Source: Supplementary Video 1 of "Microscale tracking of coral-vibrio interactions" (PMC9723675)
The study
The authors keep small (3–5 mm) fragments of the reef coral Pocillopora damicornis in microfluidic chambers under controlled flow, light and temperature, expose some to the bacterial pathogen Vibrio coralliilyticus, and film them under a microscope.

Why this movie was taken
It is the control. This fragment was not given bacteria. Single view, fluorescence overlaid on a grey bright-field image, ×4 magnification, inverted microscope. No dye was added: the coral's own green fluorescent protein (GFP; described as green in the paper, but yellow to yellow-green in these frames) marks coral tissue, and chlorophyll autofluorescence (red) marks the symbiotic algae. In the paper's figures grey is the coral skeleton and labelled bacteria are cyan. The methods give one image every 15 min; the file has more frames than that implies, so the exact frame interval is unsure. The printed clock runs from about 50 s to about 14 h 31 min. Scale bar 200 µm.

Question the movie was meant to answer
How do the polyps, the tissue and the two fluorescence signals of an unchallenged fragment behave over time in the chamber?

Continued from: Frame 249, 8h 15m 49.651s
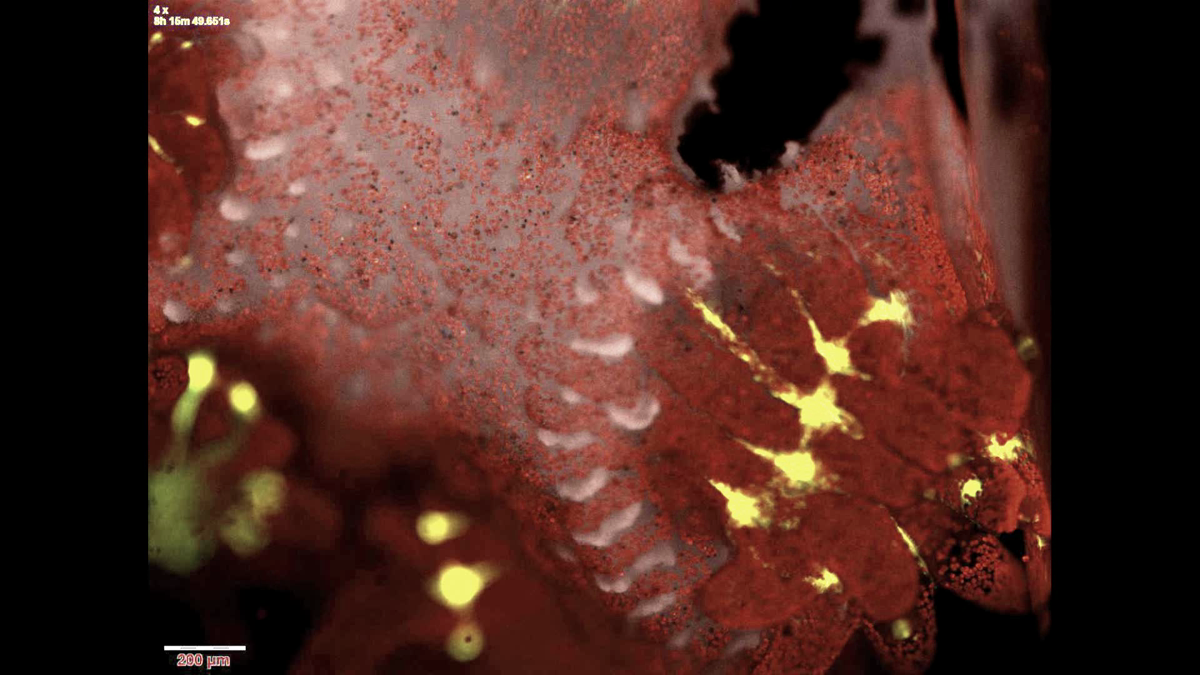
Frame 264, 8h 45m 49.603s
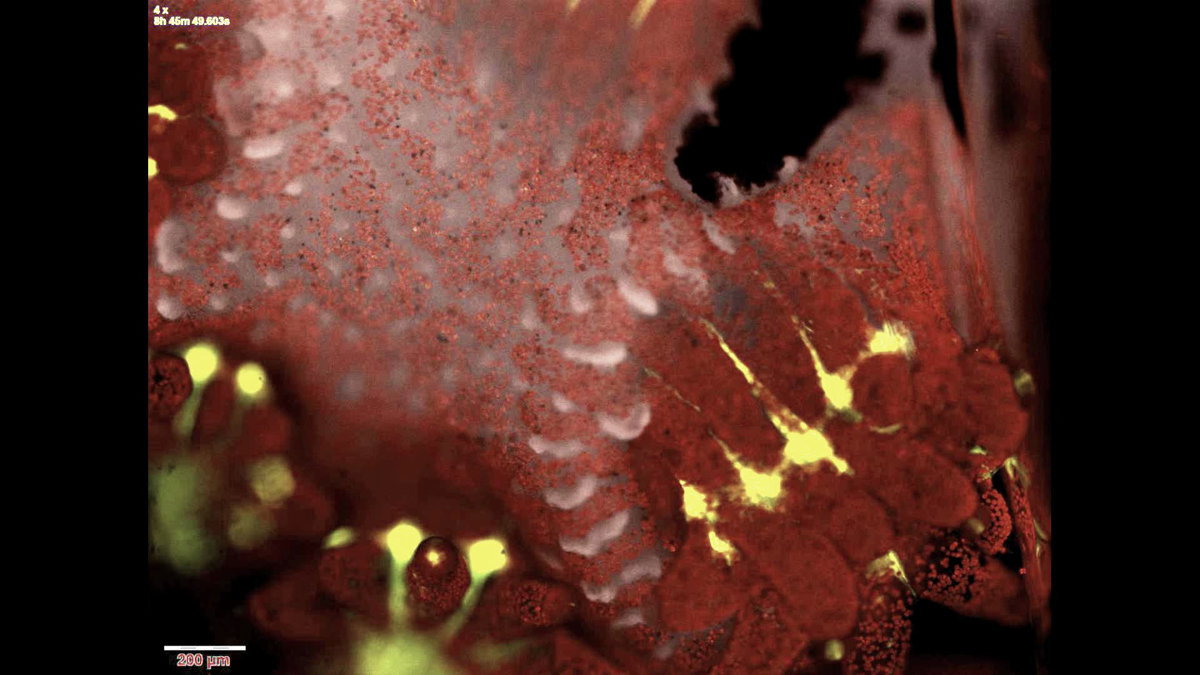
The lower polyp reopens within 30 min, so the compact spots at 8 h 15 min were a folded crown, not damaged tissue. Re-expansion is staged: by 8 h 30 min its GFP has gathered into a row of crowded lobes, and by 8 h 45 min tentacles are out and strips run from a blurred centre to separate bright patches. Seawater refilling the gut while the muscles relax is the likely cause. One tentacle now points along the viewing axis, with algae packed in its wall and a GFP spot at its tip. It sits between two bright patches, supporting two GFP sites: between the tentacle bases and at tentacle tips.

The three-patch polyp stays open, and a far-side polyp pushes out a rounded tentacle. The edge polyp remains inflated, its GFP row straightening, then bending again as the crown leans.

Skeletal projections show more clearly between the polyps, possibly because the coenosarc has flattened as polyps fill, though focus could contribute. Algae remain throughout, with no visible tissue loss.

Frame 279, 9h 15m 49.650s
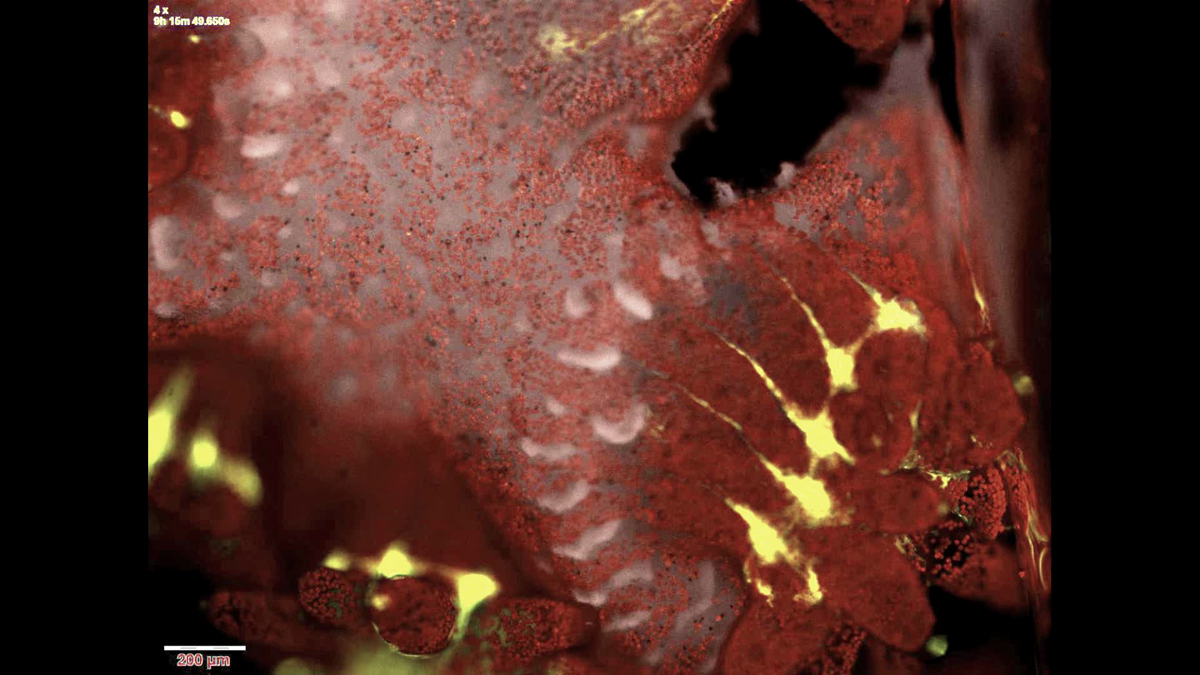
The polyps stay inflated but swing their crowns outward, so we now see more of their body walls, probably because muscles on one side of each fluid-filled column shorten. By 9 h the edge polyp has tilted enough to show a second set of GFP patches among its outer tentacles, supporting a ring around the oral disc. By 9 h 15 min most of that set is hidden again, the near-side patches form a straight row, and the crown has uncovered skeletal projections with algae-bearing coenosarc over them.

The lower and three-patch polyps lean too: strips running to a blurred centre give way to patches bordering smooth body wall. In the edge polyp, GFP strips continue past the tentacle bases toward the coenosarc. They may follow the lines where mesenteries, the gut's internal partitions, attach.

The gap polyp re-emerges as an algae-studded bulge with beaded GFP streaks, and a tentacle appears across the gap. The bulge is probably its own stretched column, with strips like the edge polyp's. It comes out while the others stay open, again arguing against simple fluid exchange. No tissue loss is evident.

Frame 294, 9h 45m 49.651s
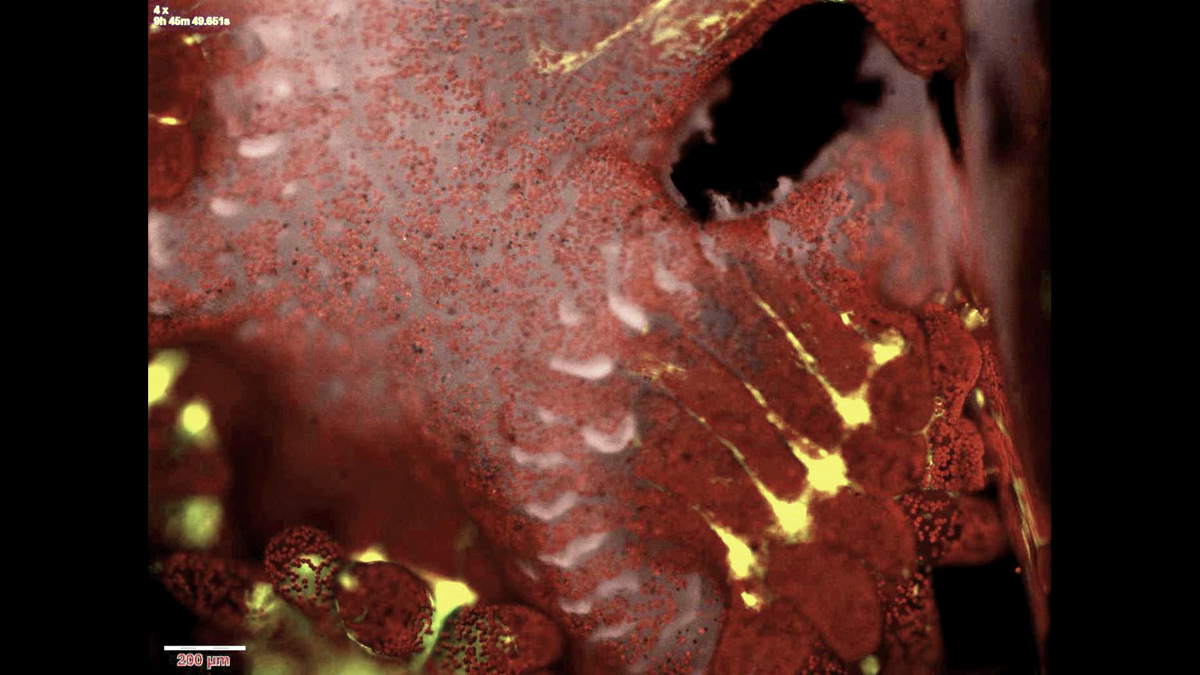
The polyps bend, twist and recover without any of them closing fully. By 9 h 30 min the edge polyp turns one tentacle toward us, and GFP forms an arc around its base linking the patches on either side, with a separate GFP spot at its tip. This is the clearest support yet for a ring at the tentacle bases plus a second site at the tips. The strips down its column curve during the turn and straighten by 9 h 45 min, so they probably mark fixed lines in the body wall, as the mesentery idea predicts, rather than passing folds.

The lower polyp leans away and returns with curled tentacles. A tentacle across the gap reaches roughly 200 µm further, then partly withdraws. By 9 h 45 min the gap polyp's bulge arches over the gap toward that tentacle, its GFP streaks drawn out and its algae spaced further apart, as expected of one stretched column and its crown. The whole fragment also keeps turning slowly, about 8° since 6 h 15 min, which brings more of the gap into view; the gap's ragged skeletal edge keeps its shape, so this widening is not tissue or skeleton breaking away.

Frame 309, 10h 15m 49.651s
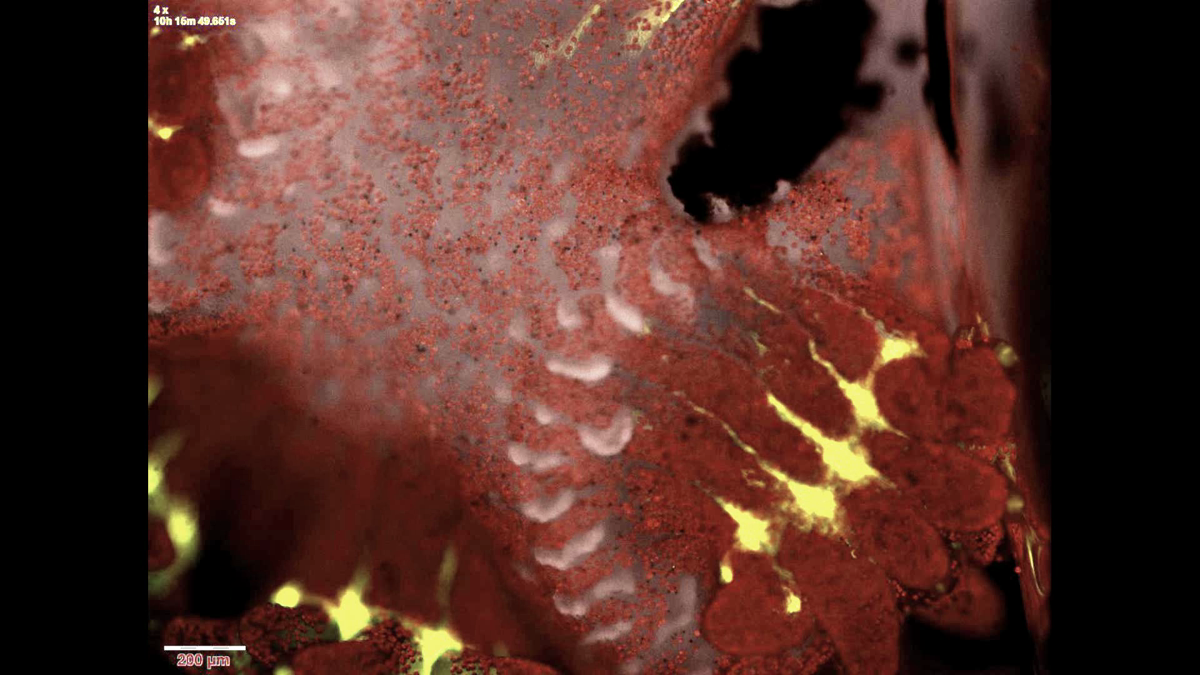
The expanded polyps keep leaning outward, turning their columns toward us, probably by shortening muscle on one side of a fluid-filled body. The lower polyp swings its curled tentacles away by 10 h, leaving GFP patches with strips running up the column toward the coenosarc; by 10 h 15 min it has swung partly back and algae-packed tentacles reappear below the patches. This is the edge polyp's layout, so the pattern is shared between polyps, as expected if strips follow the mesenteries. The three-patch polyp leans away too, opening dark water between them and showing GFP curved around a tentacle base.

The edge polyp's folded outer tentacles give way to broad, rounded ones, while its GFP patches join into a nearly continuous band. A GFP tuft appears on its column at 10 h and fades by 10 h 15 min, more likely a passing fold than new expression.

Across the gap, the tentacle withdraws by 10 h, and the gap polyp's GFP streaks recede. The coenosarc stays continuous, with algae throughout.

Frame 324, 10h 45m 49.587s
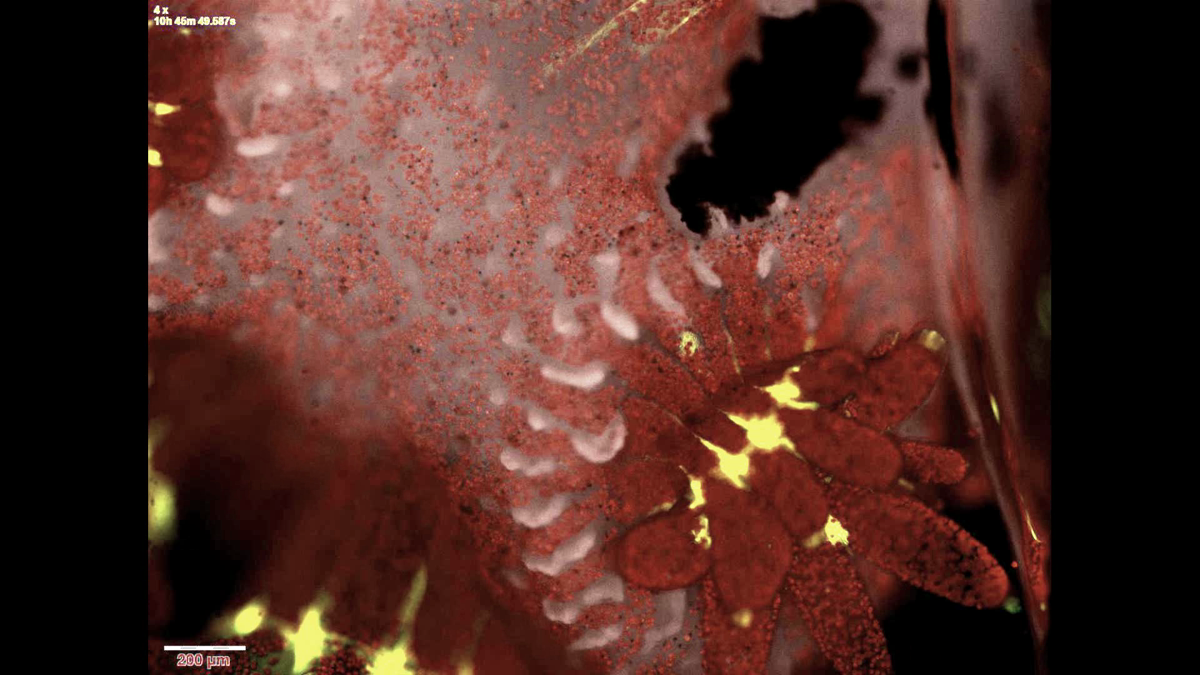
The edge polyp stretches its column, then draws it back while its tentacles lengthen, so column and tentacles can change length separately. At 10 h 30 min it still leans out, and an algae-poor, see-through area in the column suggests a thinned wall. By 10 h 45 min its GFP row has moved roughly 200 µm toward the coenosarc and its patches have shrunk, uncovering skeletal projections around its base. Long tentacles now fan outward. Shortened column muscle could push gut seawater into relaxed tentacles; the dark gaps between algae in the longest one suggest a stretched wall.

A GFP tuft on the column returns at 10 h 30 min as an open mesh, and a compact spot lies nearer the coenosarc at 10 h 45 min. If these are the same structure, it may be a lasting GFP patch, which weakens my passing-fold reading.

The three-patch polyp fades to a faint blur, then one GFP patch partly returns, probably after retraction. The gap polyp's GFP loops flatten into thin streaks. No tissue loss is evident.

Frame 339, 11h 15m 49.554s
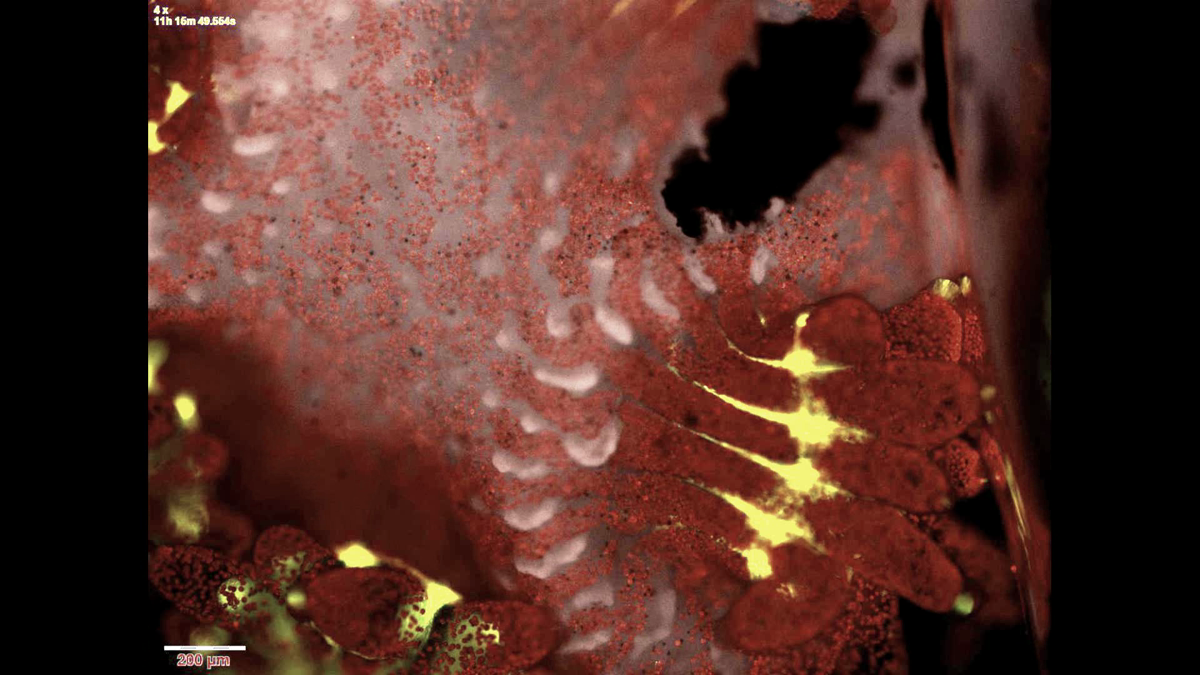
The edge polyp reverses its last movement: its column lengthens again while the tentacles shorten, then the tentacles refill. By 11 h its GFP row has moved roughly 200 µm outward, with long strips trailing toward the coenosarc and rounded tentacles crowding the rim. By 11 h 15 min the row is straight, the strips are somewhat shorter and broad tentacles extend beyond it. Seawater shifting between gut cavity and tentacles would explain this, though tilt contributes.

The compact GFP spot of 10 h 45 min is replaced at 11 h by the end of a beaded strip. It was probably a bunched part of that strip, so my lasting-patch idea now looks weaker.

The lower polyp swings its tentacles into view, with round algae standing out against diffuse GFP, probably because the two signals occupy overlapping cells or layers. The three-patch polyp regains bright GFP and tentacles, confirming a reversible withdrawal. The gap polyp's streaks vanish by 11 h, probably through retraction, although nearby coenosarc also blurs. No tissue loss is evident.

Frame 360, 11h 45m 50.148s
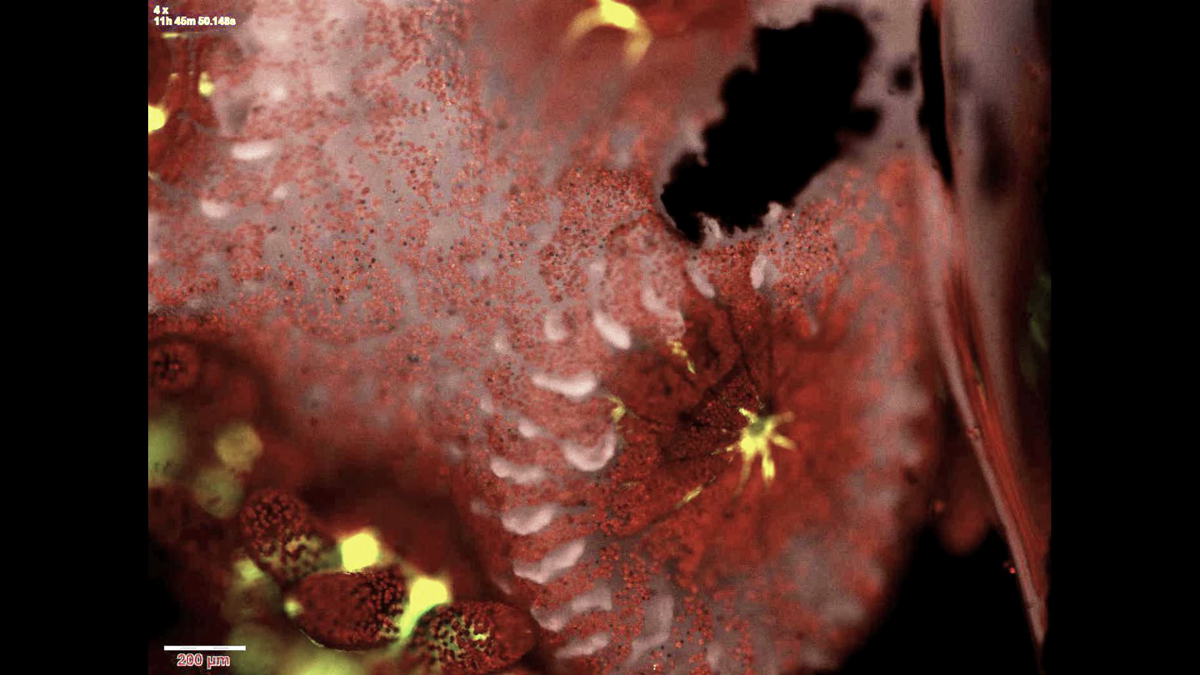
The edge polyp closes completely for the first time, within the 15 min after 11 h 30 min. At that time it was still inflated, its crown turned so that GFP around the far tentacle bases showed. Now its column and tentacles are gone and its GFP is drawn into a small star about 150 µm across, probably the puckered oral end. Longitudinal muscles, which in corals run along the mesenteries, probably pulled the crown inward while seawater left the gut. Dark lines converge on the star, and short GFP remnants of the strips lie along similar radii, supporting the mesentery idea.

Withdrawal uncovers coenosarc and skeletal projections on the outer side, so the polyp sits inside the fragment's edge. A blurred tentacle-like lobe remains beyond it, so some outer tentacles I assigned to this polyp may belong to another.

The lower polyp stays open, which suggests local control. The gap polyp shows tentacles at 11 h 30 min, then a curved GFP band. No tissue loss is evident; closure alone does not show stress.

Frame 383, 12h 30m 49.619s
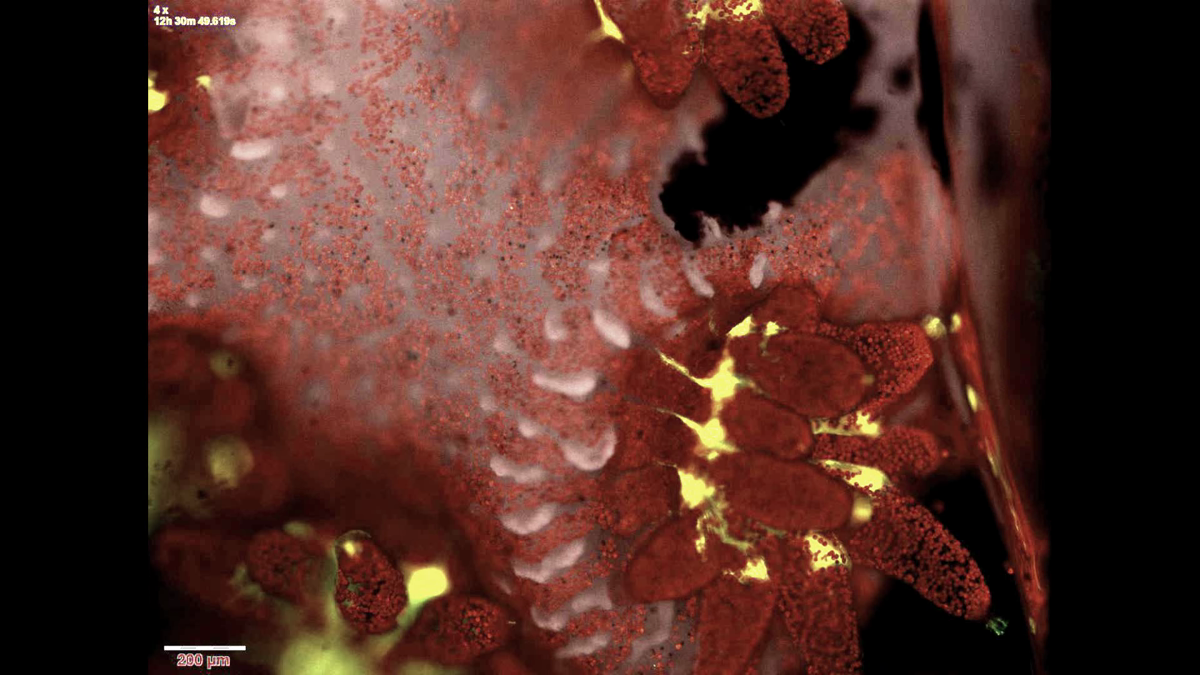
The edge polyp reverses its complete closure within 15 min, so the puckered star was a reversible contraction. By 12 h its column is stretched outward, and the star's GFP has spread into a row of patches with long strips running back toward the coenosarc. Unfolding of existing GFP explains this better than new synthesis. Seawater probably refilled the gut as the longitudinal muscles relaxed.

The polyp then changes shape rather than simply growing. From 12 h to 12 h 30 min its GFP row moves back roughly 300 µm while the tentacles lengthen and fan out, again as expected if a shortening column pushes water into them, though tilt contributes. The outer tentacles now arise beside a second GFP row, favouring one crown and weakening my suggestion that some belong to another polyp.

The two lower neighbours close as the edge polyp reopens. Both were open at 11 h 45 min; at 12 h neither the lower nor the three-patch polyp shows tentacles or bright GFP patches, though the coenosarc beside them is sharp. By 12 h 15 min the lower polyp has a row of GFP patches and the three-patch polyp a dim streak, and by 12 h 30 min both have tentacles. A signal passing from one polyp to the next could produce this order, but so could chance or a repeated disturbance, and the gap polyp keeps extending tentacles throughout. The coenosarc and its algae remain intact.

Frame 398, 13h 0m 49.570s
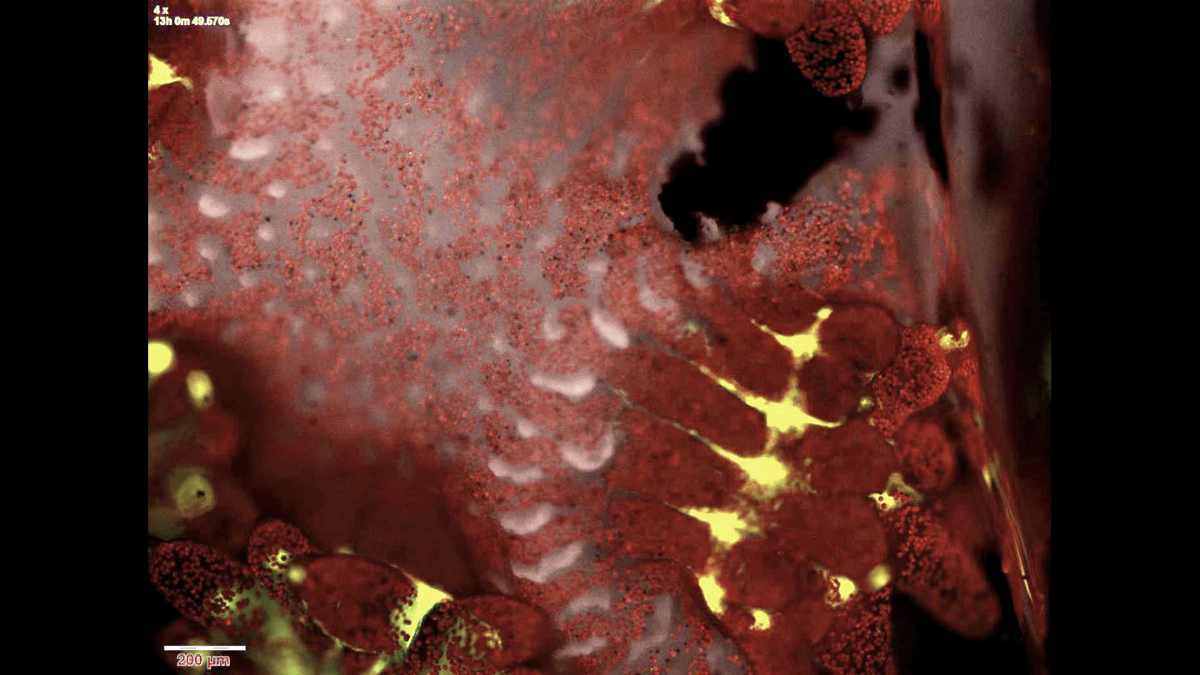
The edge polyp lengthens its column again at the expense of its tentacles, then gives part of that back. By 12 h 45 min its GFP row has moved outward by about 200–250 µm, strips trail toward the coenosarc, and the long tentacles have become short and rounded. By 13 h the row has returned roughly halfway and the far-side GFP patches and outer tentacles reappear. Repeating this exchange supports seawater shifting between gut and tentacles, though tilt still contributes. One strip is thick at 12 h 45 min and thin by 13 h, more like bunching than a lasting GFP patch.

The lower polyp spreads broad tentacles in which algae stand out against GFP, again suggesting overlapping layers or cells. Its three-patch neighbour brightens by 12 h 45 min, while the gap polyp withdraws most of its tentacles, so they remain only loosely coordinated.

Beside the gap, coenosarc veils several skeletal projections and its algae sharpen, probably through slight local swelling. No tissue loss is evident.

